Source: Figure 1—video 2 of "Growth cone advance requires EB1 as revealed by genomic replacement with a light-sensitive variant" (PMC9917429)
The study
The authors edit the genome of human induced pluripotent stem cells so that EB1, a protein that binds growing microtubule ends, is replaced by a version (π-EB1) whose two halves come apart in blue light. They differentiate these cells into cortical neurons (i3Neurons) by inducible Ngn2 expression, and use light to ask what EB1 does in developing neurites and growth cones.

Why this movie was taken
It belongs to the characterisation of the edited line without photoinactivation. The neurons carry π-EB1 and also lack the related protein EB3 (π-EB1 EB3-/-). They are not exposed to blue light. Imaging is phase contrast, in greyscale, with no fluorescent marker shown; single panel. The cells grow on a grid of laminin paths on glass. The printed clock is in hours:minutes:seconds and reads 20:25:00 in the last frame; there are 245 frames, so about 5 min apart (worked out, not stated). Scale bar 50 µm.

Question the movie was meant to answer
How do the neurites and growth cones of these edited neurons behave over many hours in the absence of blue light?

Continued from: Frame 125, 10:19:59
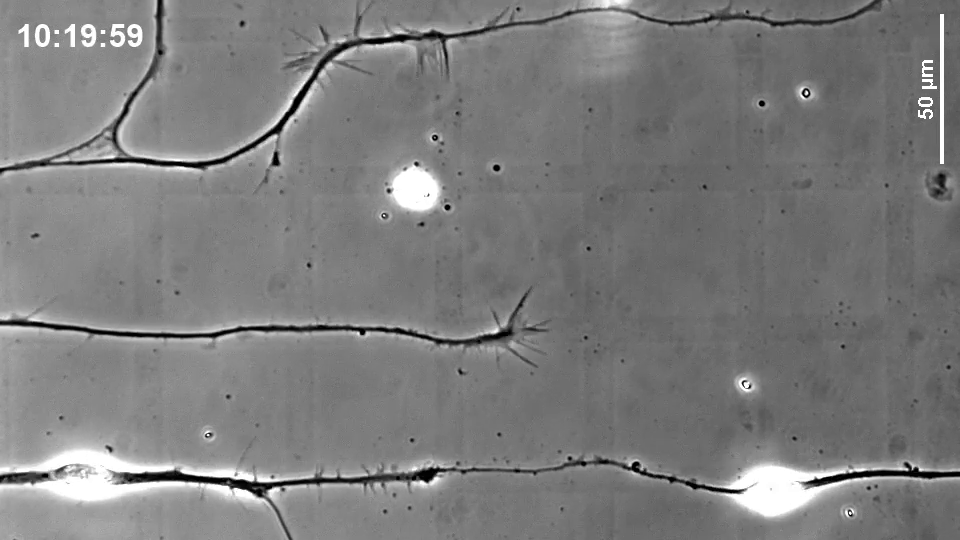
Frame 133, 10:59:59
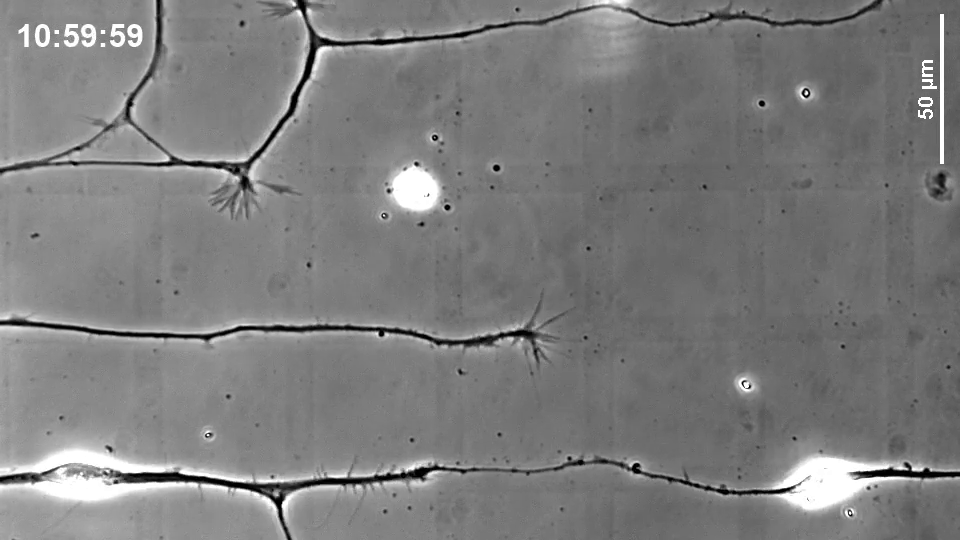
The upper bundle redirects outgrowth from its shaft into two processes leaving at its corners. The leading front dwindles to a few filopodia, creeps about 20 µm farther and is gone by 10:40, while the fan behind it leaves the upper bend as a process that carries a filopodial fan by 10:54:59. The swollen side process of the lower bend is lost by 10:30. A fresh group of filopodia then appears on the shaft below the upper bend at 10:35 and travels about 30 µm within 10 min to the lower corner, where a broad growth cone opens by 10:45. It runs the opposite way to the earlier front, so it could be a growth cone turning back, another one following the shaft, or a growth-cone-like actin wave feeding a new branch. The shaft between the corners straightens and both shift about 10 µm, fitting traction by these growth cones. My second-neurite reading of the front remains unproven. At the fork, the web opens into a triangle with two arms, probably separating fasciculated neurites under this tension.

The right cell body moves steadily another 17 µm away from the contact, while the bead behind it stays put, further supporting somal translocation.

The left side process zips about 8 µm outward, mostly after 10:45, and the middle-left growth cone gains a few micrometres.

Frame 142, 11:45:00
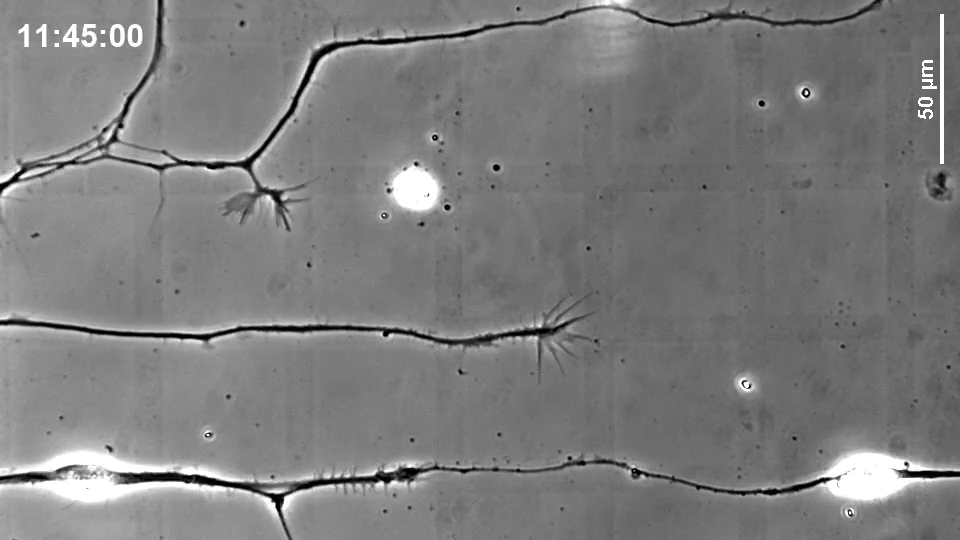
The upper bundle reabsorbs one of its two outgrowths and keeps the other. The process at the upper corner swings back, forms a small loop with the shaft by 11:14:59 and merges with it within about 5 min, fitting renewed neurite-neurite adhesion. The corner rounds but hardly recoils, so that process's traction is not needed to hold the bend. The lower growth cone instead draws out a neck and splits into two lobes by 11:40. At the fork, filopodia flare around 11:10–11:20 and activity shifts about 40 µm along the neighbouring shaft toward the left margin. The triangle flattens into several strands, suggesting a growth cone separating fasciculated neurites, though their identities cannot be traced.

The right cell body pauses until about 11:10, then moves about 14 µm away from the contact. Landmarks on the neurite ahead and behind stay put, strengthening the case for somal translocation through an anchored neurite.

The middle-left growth cone gains about 7 µm, mostly after 11:30.

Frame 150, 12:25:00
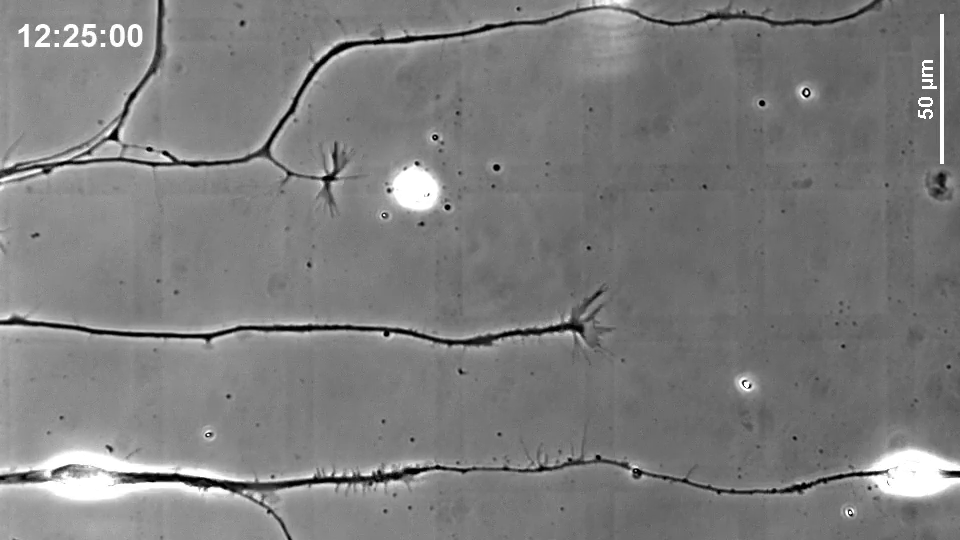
The split growth cone on the upper bundle resolves into one leader. Both lobes spread at 11:49:59; then the left one shrinks to a small node by about 12:05, while the other advances nearly 20 µm on a thin neck before pausing with its fan open. The bundle's corner shifts about 6 µm the same way, probably under traction. Microtubules may have been retained in one lobe, but phase contrast cannot show this. At the fork, a side process appears around 12:05–12:10 and retracts by 12:20, and the strands gather into fewer tracks, suggesting renewed fasciculation.

The right cell body moves steadily another 16 µm from the contact while the distal bead stays put. A dense swelling trails it by about 10 µm, probably cytoplasm or organelles drawn along within the neurite. Filopodia sprout from the thin link by 12:20, so this stretched shaft stays protrusive.

The left side process loses its web and unzips about 15 µm toward its cell body after 12:10. The middle-left growth cone gains about 9 µm, mostly after 12:05.

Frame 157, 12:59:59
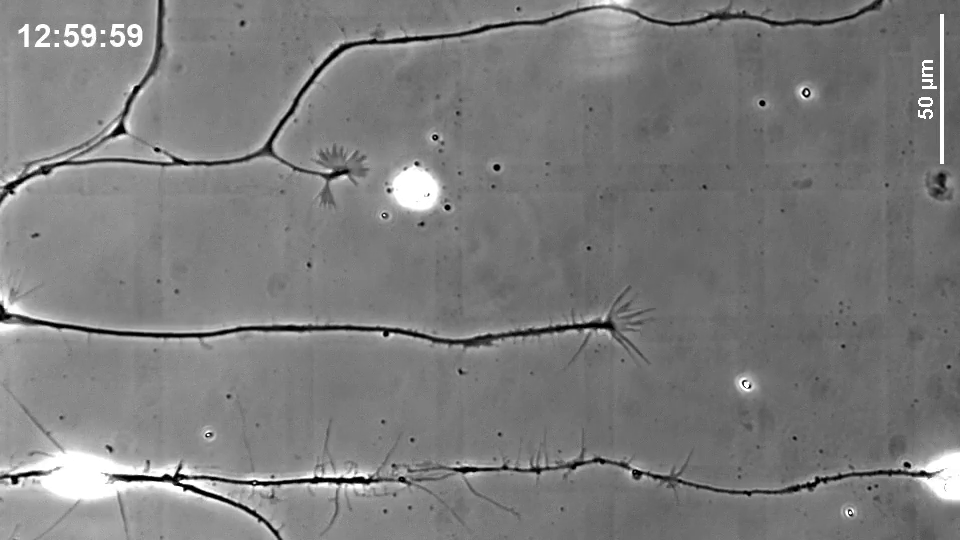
The left neuron contracts abruptly, then throws out protrusions. Between 12:40 and 12:45 its shaft loses its filopodia and becomes smooth, the thick end pulls back roughly 10–20 µm from the contact leaving only thin strands, and the cell body rounds up. This is fast enough to suggest actomyosin contraction, although stress is possible. By 12:50 the end has partly regrown with many filopodia and small loops, and from 12:55 long processes, some over 20 µm, spread from shaft and cell body. They reach substrate the cell had not covered, so they are probably new protrusions rather than retraction fibres. The shaft next to the cell body thins, and beads appear along it. The contact zone frays, yet thin strands still link the two neurons. The side process also unzips roughly 10 µm toward the cell body.

The right cell body moves another 15 µm away and partly leaves view, its bead still fixed, while filopodia sprout from the link.

At the left margin, a growth cone enters around 12:30; the middle-left neurite is lifted toward it by 12:45 and the upper bundle bends toward it by 12:55. The middle-left neurite then partly relaxes around a filopodia-bearing node, probably that growth cone bridging them. The middle-left growth cone gains about 10 µm, while the upper one mainly keeps its fan spread.

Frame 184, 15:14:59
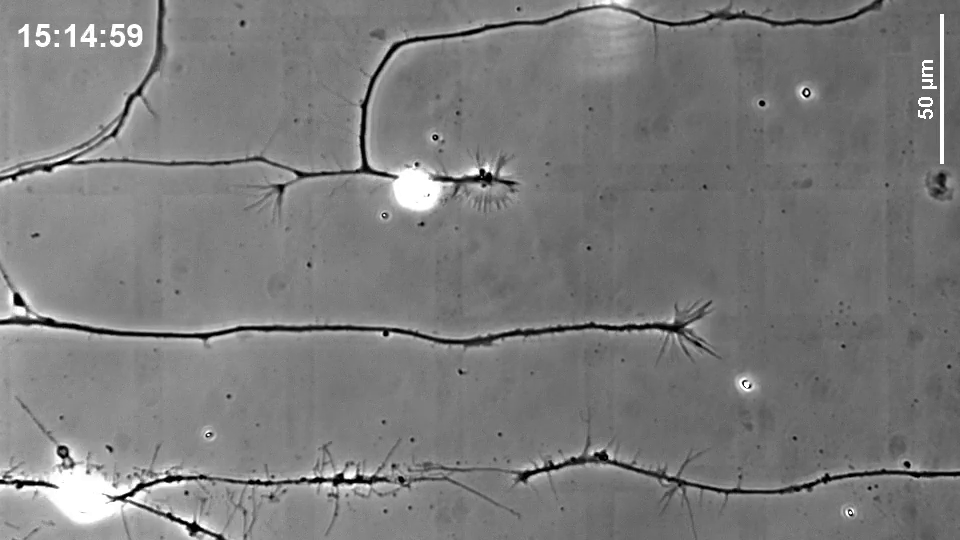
The facing lower neurons finally part: the right neurite's dark end pulls back about 40 µm, leaving thin strands, and by 13:44:59 it is a blunt end with a perpendicular process about 15 µm long. That process shortens and is gone by 14:45, while the tip regrows about 20 µm along the path. The shaft farther back hardly shifts, so the retraction was local, not recoil of the whole neurite. The right cell body leaves view.

The left neuron's leading shaft changes little in shape after its outburst: most side processes keep their positions, while the shaft becomes increasingly beaded and a swelling forms on its distal part, suggesting local degeneration or stress. Its side process unzips back to its cell body after 14:50 as the body shifts about 6 µm that way, strengthening the second-neurite reading and suggesting tension.

The upper growth cone passes a rounded, phase-bright body, probably a dead cell, and advances about 45 µm. The corner behind it follows by about 30 µm, consistent with strong traction. A side growth cone appears behind that corner. The fork's triangle disappears after 14:50, probably as an arm detached or zipped.

The middle-left growth cone gains about 22 µm, mostly after 13:20, without light exposure.

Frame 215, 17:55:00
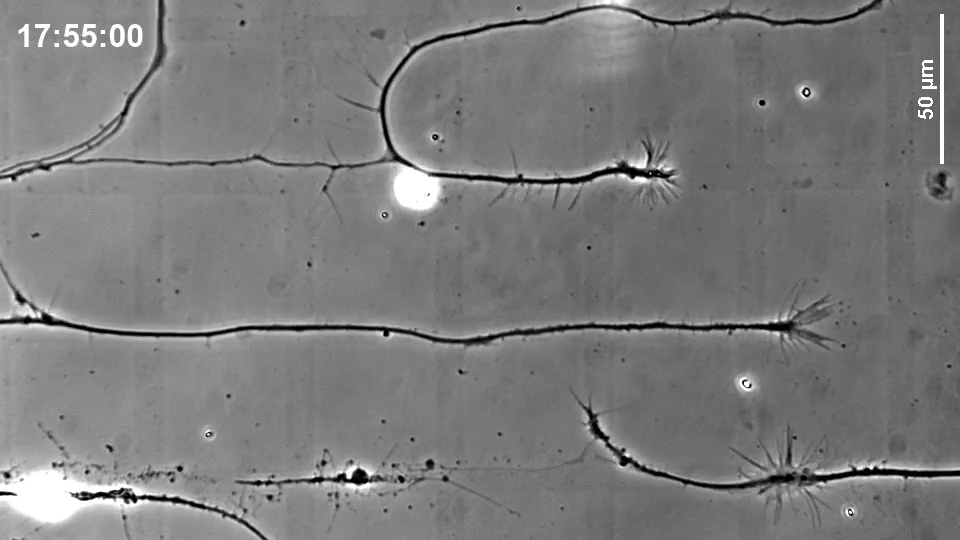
The left lower neuron loses its leading neurite. Between about 15:25 and 15:40 a filopodia-bearing swelling travels along the side process toward the cell body, drawing that process against the shaft; the shaft then thins where they meet and has separated there by 15:55. The side process, now merged with what remained near the cell body, is its only visible neurite on this side. The cell body then shifts about 13 µm away. The isolated distal piece stays put for two hours among beaded remnants. Its beads and swelling were present before the break, so loss of soma supply cannot be their only cause; local degeneration or stress probably weakened the shaft, and tension parted it.

The right lower tip leaves the path by 16:04:59 and turns steeply away. Behind it, a filopodial fan travels about 95 µm toward its cell body by 17:24:59, but lies some 35 µm farther out at 17:55. This could be a second growth cone retracting and re-advancing; actin waves elsewhere run from cell body to tip (PMC4805541), so the inward leg fits one poorly.

After 15:40 the upper and middle-left growth cones advance steadily, about 55 and 37 µm in the whole interval. The upper corner shifts about 9 µm and rounds, fitting traction. These two neurons still sustain growth without EB3, so the left neuron's loss is not general.

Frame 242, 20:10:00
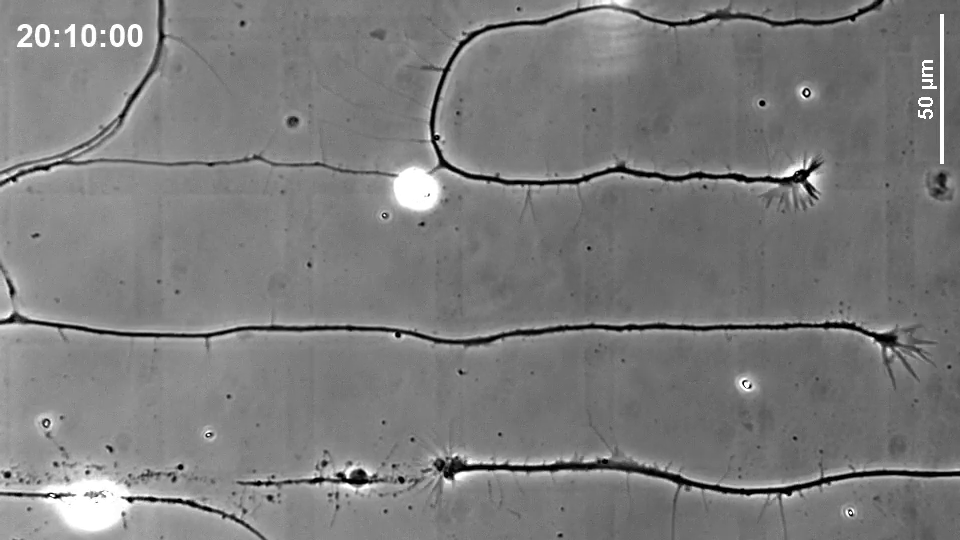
The edited neurons sustain outgrowth, and the right lower neurite rebuilds a leading growth cone. Its turned-away tip swings back onto the path by 18:15 while the filopodial fan behind moves outward about 35 µm, and the two have merged by about 18:30. The tip then advances about 50 µm into the left neuron's beaded remnants. This revives the growth-cone-like wave I said fitted poorly, at least for the outward leg; a second growth cone catching up remains possible.

The upper bend slips about 15 µm by 18:15, far more than its growth cone advances, then barely moves. Thin trailing fibres suggest adhesions failed under tension. That growth cone advances nearly 50 µm overall, faster after 18:40, so it does not depend on continued bend movement.

The middle-left growth cone gains about 32 µm and steers toward the lower path by 19:45, its shaft following. The left cell body moves about 15 µm back toward its surviving neurite, mostly after 18:40, indicating that the neuron stays motile.

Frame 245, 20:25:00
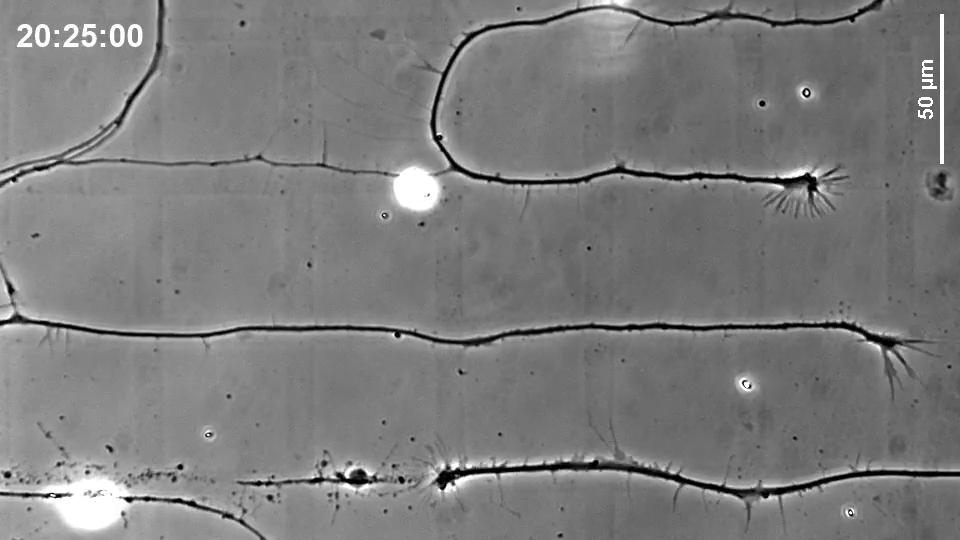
The edited neurons end the movie still probing and pulling without blue light. The upper growth cone opens its compact filopodia into a radial fan and advances about 4 µm. The lower corner behind it is cut by roughly 4–5 µm, mostly by 20:15, leaving a thin strand to the rounded, probably dead cell. This fits local adhesions yielding under shaft tension, so this bend is still not fully anchored.

The right lower tip stalls among the beaded remnants: its core shifts about 4 µm sideways and its fan thins, without clear retraction. Its shaft raises a new filopodia-bearing web farther back by 20:20 and kinks there, probably through local actin assembly and adhesion. The middle-left growth cone holds position while gathering filopodia into forward and sideways groups, so it is paused rather than inactive.

Over the whole movie, these neurons kept outgrowth, steering and retraction without EB3. With no control here, the movie cannot show that their rates are normal.

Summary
Neurites advance as growth-cone actin probes and pulls on laminin while microtubules, unseen here, probably consolidate the shaft behind. These edited neurons grew, turned, retracted and adhered for 20 hours. The lower neurites repeatedly touched and parted, parting again by 3:50, rejoined within minutes of 4:20, then stayed linked, by thin strands after 12:45, until about 13:45. The right cell body moved toward its partner until about 7:00, reversed from about 7:25, and had travelled about 100 µm back by 12:25. The left neuron contracted abruptly at 12:45, then became protrusive; its leading neurite beaded and broke by 15:55, leaving a swollen remnant. Its other neurite survived. The upper neurite fasciculated with a neighbour by 3:25 and carried a protrusive front away from their fork from 9:05 until about 10:35. Filopodia then ran back along it to a corner, where from 10:45 a growth cone opened that eventually led growth in nearly the opposite direction to the original one. Its bend slipped repeatedly, probably under traction. The middle-left growth cone advanced about 190 µm between 4:20 and 20:25, with pauses.

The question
Partly answered. Without blue light, edited growth cones extend, pause, steer, retract and regrow for hours. The middle-left growth cone averages about 12 µm/h from 4:20 to 20:25. The upper one gains about 160 µm from 12:25 to 20:25, and both still carry filopodial fans in the last frame. In a companion movie, a π-EB1 growth cone approaching a lit zone advances at about 17 µm/h, a similar order, but that is not a wild-type control. The contact at 4:20 and later parting show reversible interactions. The left neuron's loss, visible at 20:25, shows that not every neurite is stable. A few neurons without a wild-type or EB3-containing control cannot establish normal rates. Phase contrast shows neither microtubules nor EB1, so intact π-EB1 function is inferred.

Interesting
1. The right cell body reverses direction, and landmarks on its neurites then stay fixed as it travels (9:00–12:25). This suggests somal translocation through anchored neurites, with motor or contractile polarity switching. I am fairly confident of the movement, not its driver. Image nucleus and centrosome; inhibit dynein or myosin II.

2. Filopodial fans move both ways along shafts: on the upper neurite (9:05–10:45) and on the right one, about 95 µm inward, then back out to the tip (16:05–18:30). Actin waves elsewhere run from cell body to tip (PMC4805541), so the reverse legs may be growth cones retracting or following another shaft. Each episode comes before a rebuilt or redirected growth cone. I am sure of the movements, unsure of neurite identity. Use sparse membrane labelling with live actin and microtubule imaging.

3. The left neuron loses one neurite but keeps another, and the distal fragment persists for hours. Beading and swelling come before the break, so degeneration or stress probably weakened it before tension parted it; confidence in cause is low. Compare frequency with control lines, image calcium and axonal integrity, and test myosin II or SARM1 inhibition.

